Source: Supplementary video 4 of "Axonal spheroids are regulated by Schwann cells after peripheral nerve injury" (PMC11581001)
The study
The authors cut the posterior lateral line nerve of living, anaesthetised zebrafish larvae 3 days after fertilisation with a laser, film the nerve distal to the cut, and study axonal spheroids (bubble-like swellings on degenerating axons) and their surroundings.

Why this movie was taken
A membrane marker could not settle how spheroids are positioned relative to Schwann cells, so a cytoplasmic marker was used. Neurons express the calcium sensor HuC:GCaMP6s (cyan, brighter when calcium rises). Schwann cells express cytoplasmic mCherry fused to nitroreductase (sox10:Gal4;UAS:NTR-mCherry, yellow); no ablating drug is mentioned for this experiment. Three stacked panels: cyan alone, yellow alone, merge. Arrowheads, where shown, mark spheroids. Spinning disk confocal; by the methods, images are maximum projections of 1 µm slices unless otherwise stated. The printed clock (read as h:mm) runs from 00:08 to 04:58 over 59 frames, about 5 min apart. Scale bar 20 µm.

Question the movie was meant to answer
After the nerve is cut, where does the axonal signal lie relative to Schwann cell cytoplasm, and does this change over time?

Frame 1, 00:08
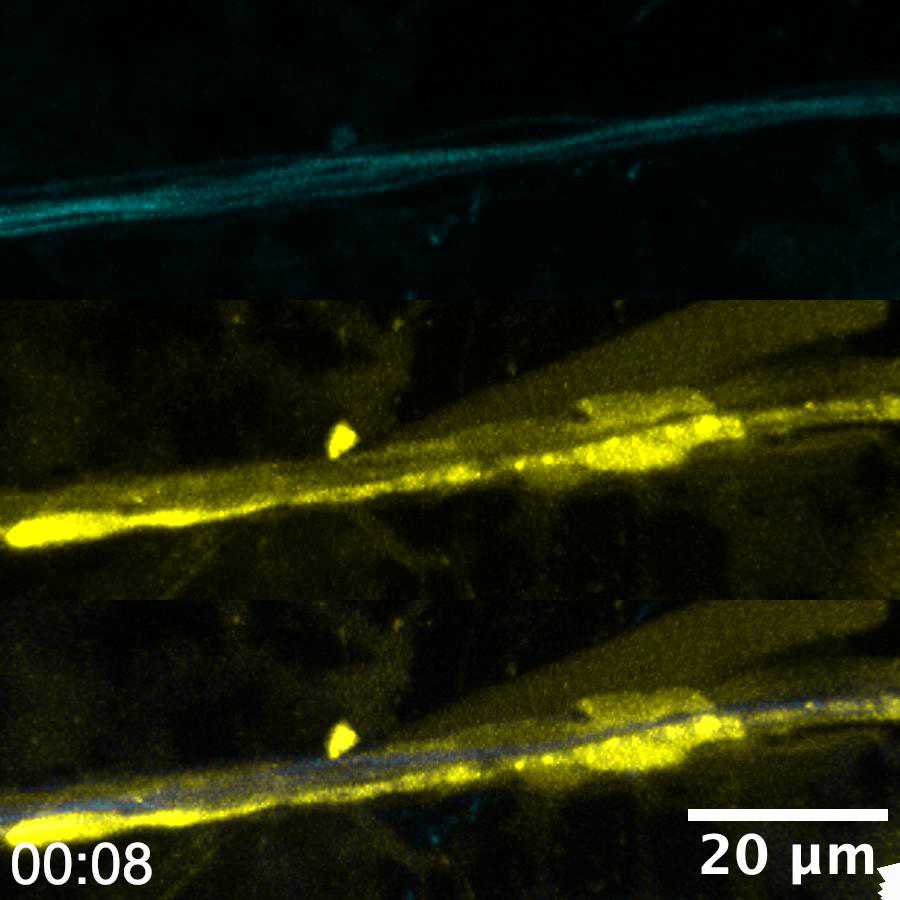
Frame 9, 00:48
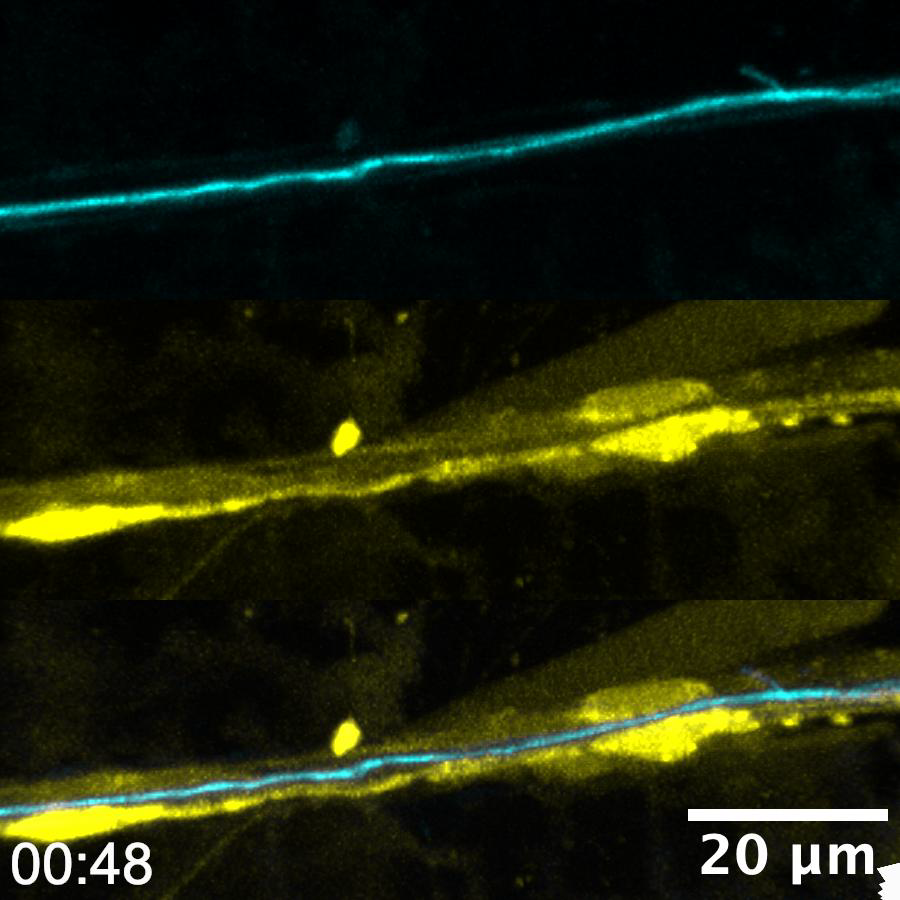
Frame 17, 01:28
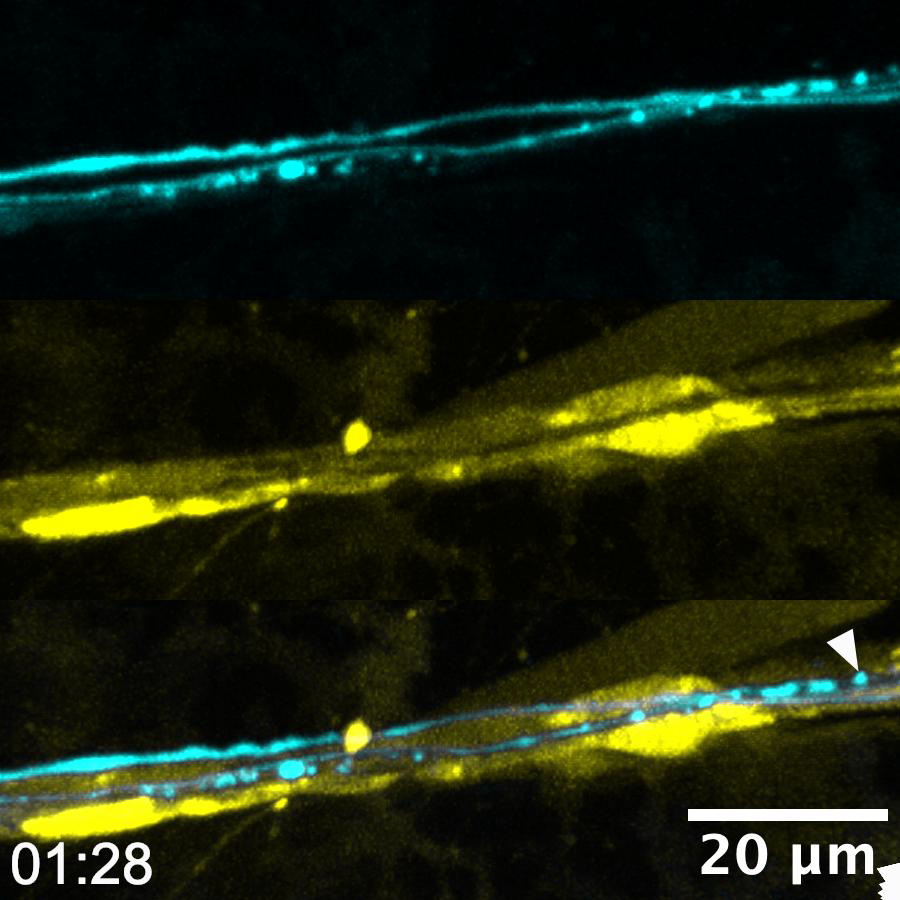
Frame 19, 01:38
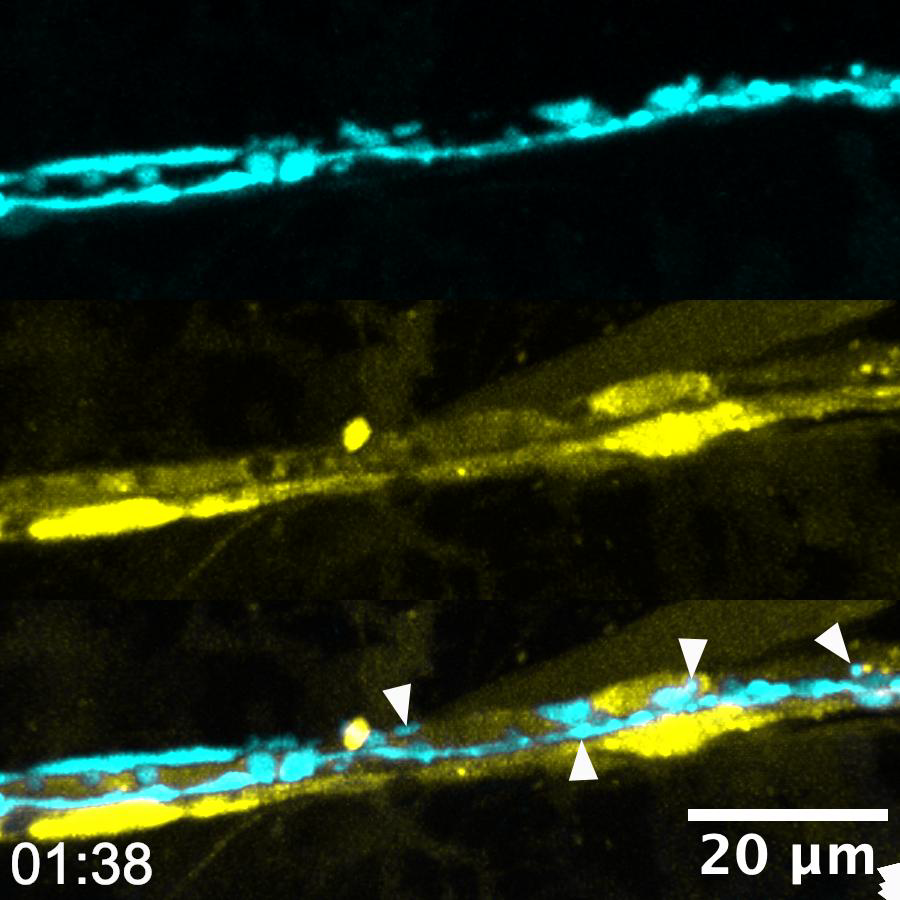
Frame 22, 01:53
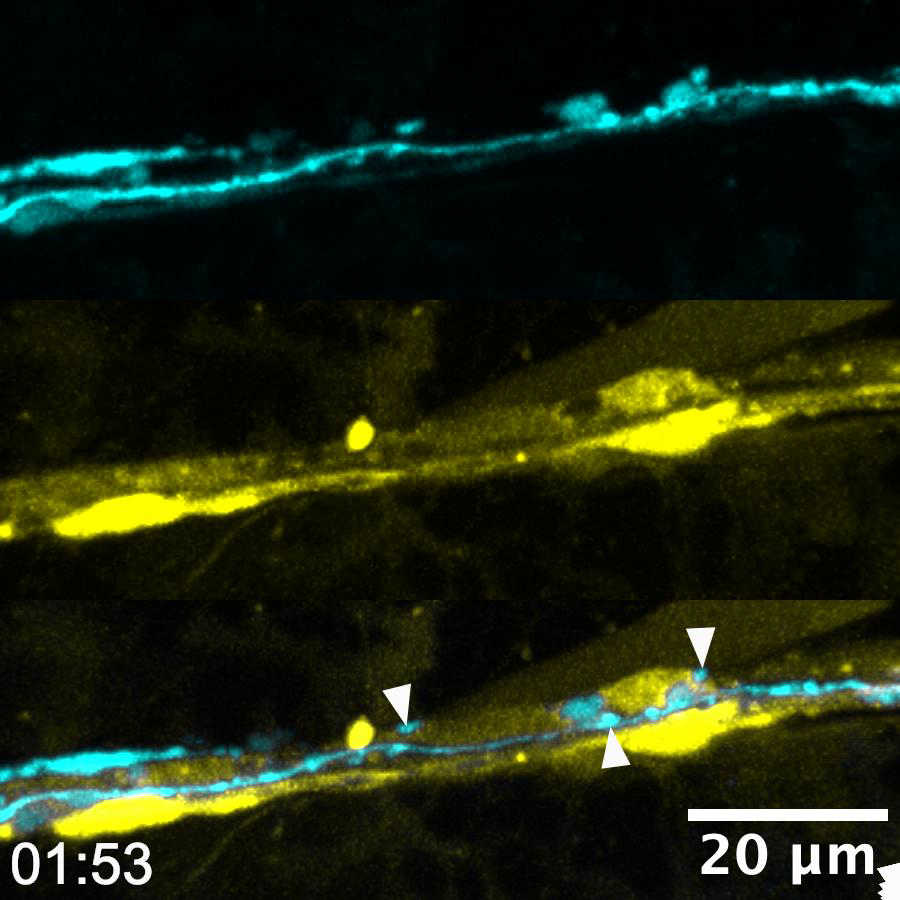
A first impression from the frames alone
Smooth strand, then beads, then a smooth bright strand again on the same path. Seen: a continuous bright strand at 00:48 becomes discrete spheroids by 00:53. At 01:03 a continuous bright strand runs along nearly the same path through a swelling at one former spheroid site, and it beads by 01:13. The simplest inference is a second axon failing alongside the first. Alternatively, the first beading was reversible and the axon briefly re-formed a continuous calcium-filled core, which would mean early spheroids are not yet a point of no return.

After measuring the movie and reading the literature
Cut nerve fibres probably fail one after another
A bright nerve fibre that seems to bead and then turn smooth again is more likely two neighbouring fibres dying minutes apart than one fibre recovering, although this movie alone cannot prove it.

After the lateral line nerve is cut, one calcium-bright strand appears (frames 7-9), breaks into beads (frame 10, 00:53) and largely fades (frame 11). At frame 12 (01:03) a smooth bright strand is back, and it beads by 01:18-01:23. This alternation is real, once in this movie: the fraction of bright columns runs 0.85, 0.29, 0.11, 0.87, 0.97, 0.88, 0.46, 0.28 over frames 9-16, with two pulses of total signal.

Did one axon recover, or did a neighbour take its place? The test that would decide, a single labelled axon filmed faster, cannot be run here, and I did not fit two lines formally. Path measurements favour two axons but are not decisive. Frames 9 and 12 differ by 2.9 px RMS, against 0.7-1.4 px between consecutive frames of a smooth strand, and seven frame-10 beads fit the first path (1.3 px) better than the second (3.9 px). Two lines are visible together in frames 12-14. Against this, later frames without a new smooth strand also differ by 2.8 px, the median-based difference is only 1.6 px, drift leaves about 4 px of the kink offset, and a reference strand elsewhere moved about 4 px. The second strand was not resolvable beforehand, and the dim signal at the kink swaps bands at frame 11, as it would if the same fibres had shifted.

Other events support the two-axon reading. Smooth strands light on plainly separate paths at frame 17 of this movie and in 2 of 5 other movies, media-6 and media-3. Whole-nerve alternation is seen in 2 of 5, media-6 and media-7. In media-1, the one with a separable strand at 1.5 min sampling, it did not return to smooth. Media-2 and media-3 seem to be one nerve.

The paper samples several calcium transients per larva, and Fig. 2c shows beads vanishing to leave a smooth line, but the passages read do not discuss this sequence. Asynchronous failure with a fixed order per axon is known from cultured mouse axons (PMC8612704), and asynchronous fragmentation from mouse nerve (PMC549193).

I put a second axon at about 80% and some form of same-axon recovery or relighting at about 17%. Seen: alternation, two pulses, a local path difference. Inferred: two axons. Untested: the cause of the staggered timing, and whether early beads are a point of no return.

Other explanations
1. Same axon: beads were reversible and a continuous calcium-filled core re-formed, about 10%. FOR: near-overlap away from the kink; swelling close to a former bead; band reversal at frame 11 fits a shifted fibre. AGAINST: two lines in frames 12-14; no return to smooth in media-1 (1 movie); separate-path strands seen elsewhere.
2. Same axon kept intact while calcium beads faded, its kink straightened, and a second calcium wave ran along it, about 7%. FOR: reference-strand movement of about 4 px, path drift of 2.8 px at 12v15. AGAINST: beads at frame 10 are still on the old course, so the shift must coincide with signal loss.
3. Focus change, drift or spliced frames, about 2%. FOR: tissue moves up to 3.4 px. AGAINST: the cell body and yellow panel are continuous through frames 9-13.
4. Saturation or display scaling, about 1%. AGAINST: 0.06% and 0.14% saturated pixels at frames 9 and 12 with the same continuity.

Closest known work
NEAREST: PMC8612704 (opened, passages). 22 single cut mouse DRG axons in culture: a second calcium rise precedes shape change, then swelling and fragmentation; timing varies from under 4 h to nearly 10 h between axons, order is constant. Same: one ordered course per axon, asynchronous. Differs: mouse, culture, single axons, hours.
PMC549193 (opened, passages): cut or crushed mouse nerve, axons fragment abruptly and asynchronously. Same: axon-by-axon failure within a nerve. Differs: YFP not calcium, 36-44 h.
PMC7508847 (not opened; abstract opening): calcium and spheroids in injured mouse sympathetic neurons in vitro.
PMC3780720 (not opened; abstract opening): live zebrafish peripheral axon degeneration.
PMC5583981 (not opened; title and abstract opening): reversible axonal dystrophy by calcium modulation in frataxin-deficient neurons.
Vargas et al. 2015 is cited in PMC8612704; not found, not read.
Left as new: nothing beyond one more example in living zebrafish.

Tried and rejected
Straightening along the frame-9 path after whole-panel yellow registration: the cell body and yellow panel gave different shifts. Searching for strand B as a dim line before it lit: not resolved. Continuity alone cannot separate one axon from two. In media-7 the path metric was about 1-2 px within bright episodes (14v15, 19v20, 25-27) and 2.4-6.7 px between them, but 12v14 was 5.5 px and the nerve is crowded, so it was not used as proof. The path tracker follows the brightest pixel, so tests of beads against the path of their own frame are circular and were not counted.

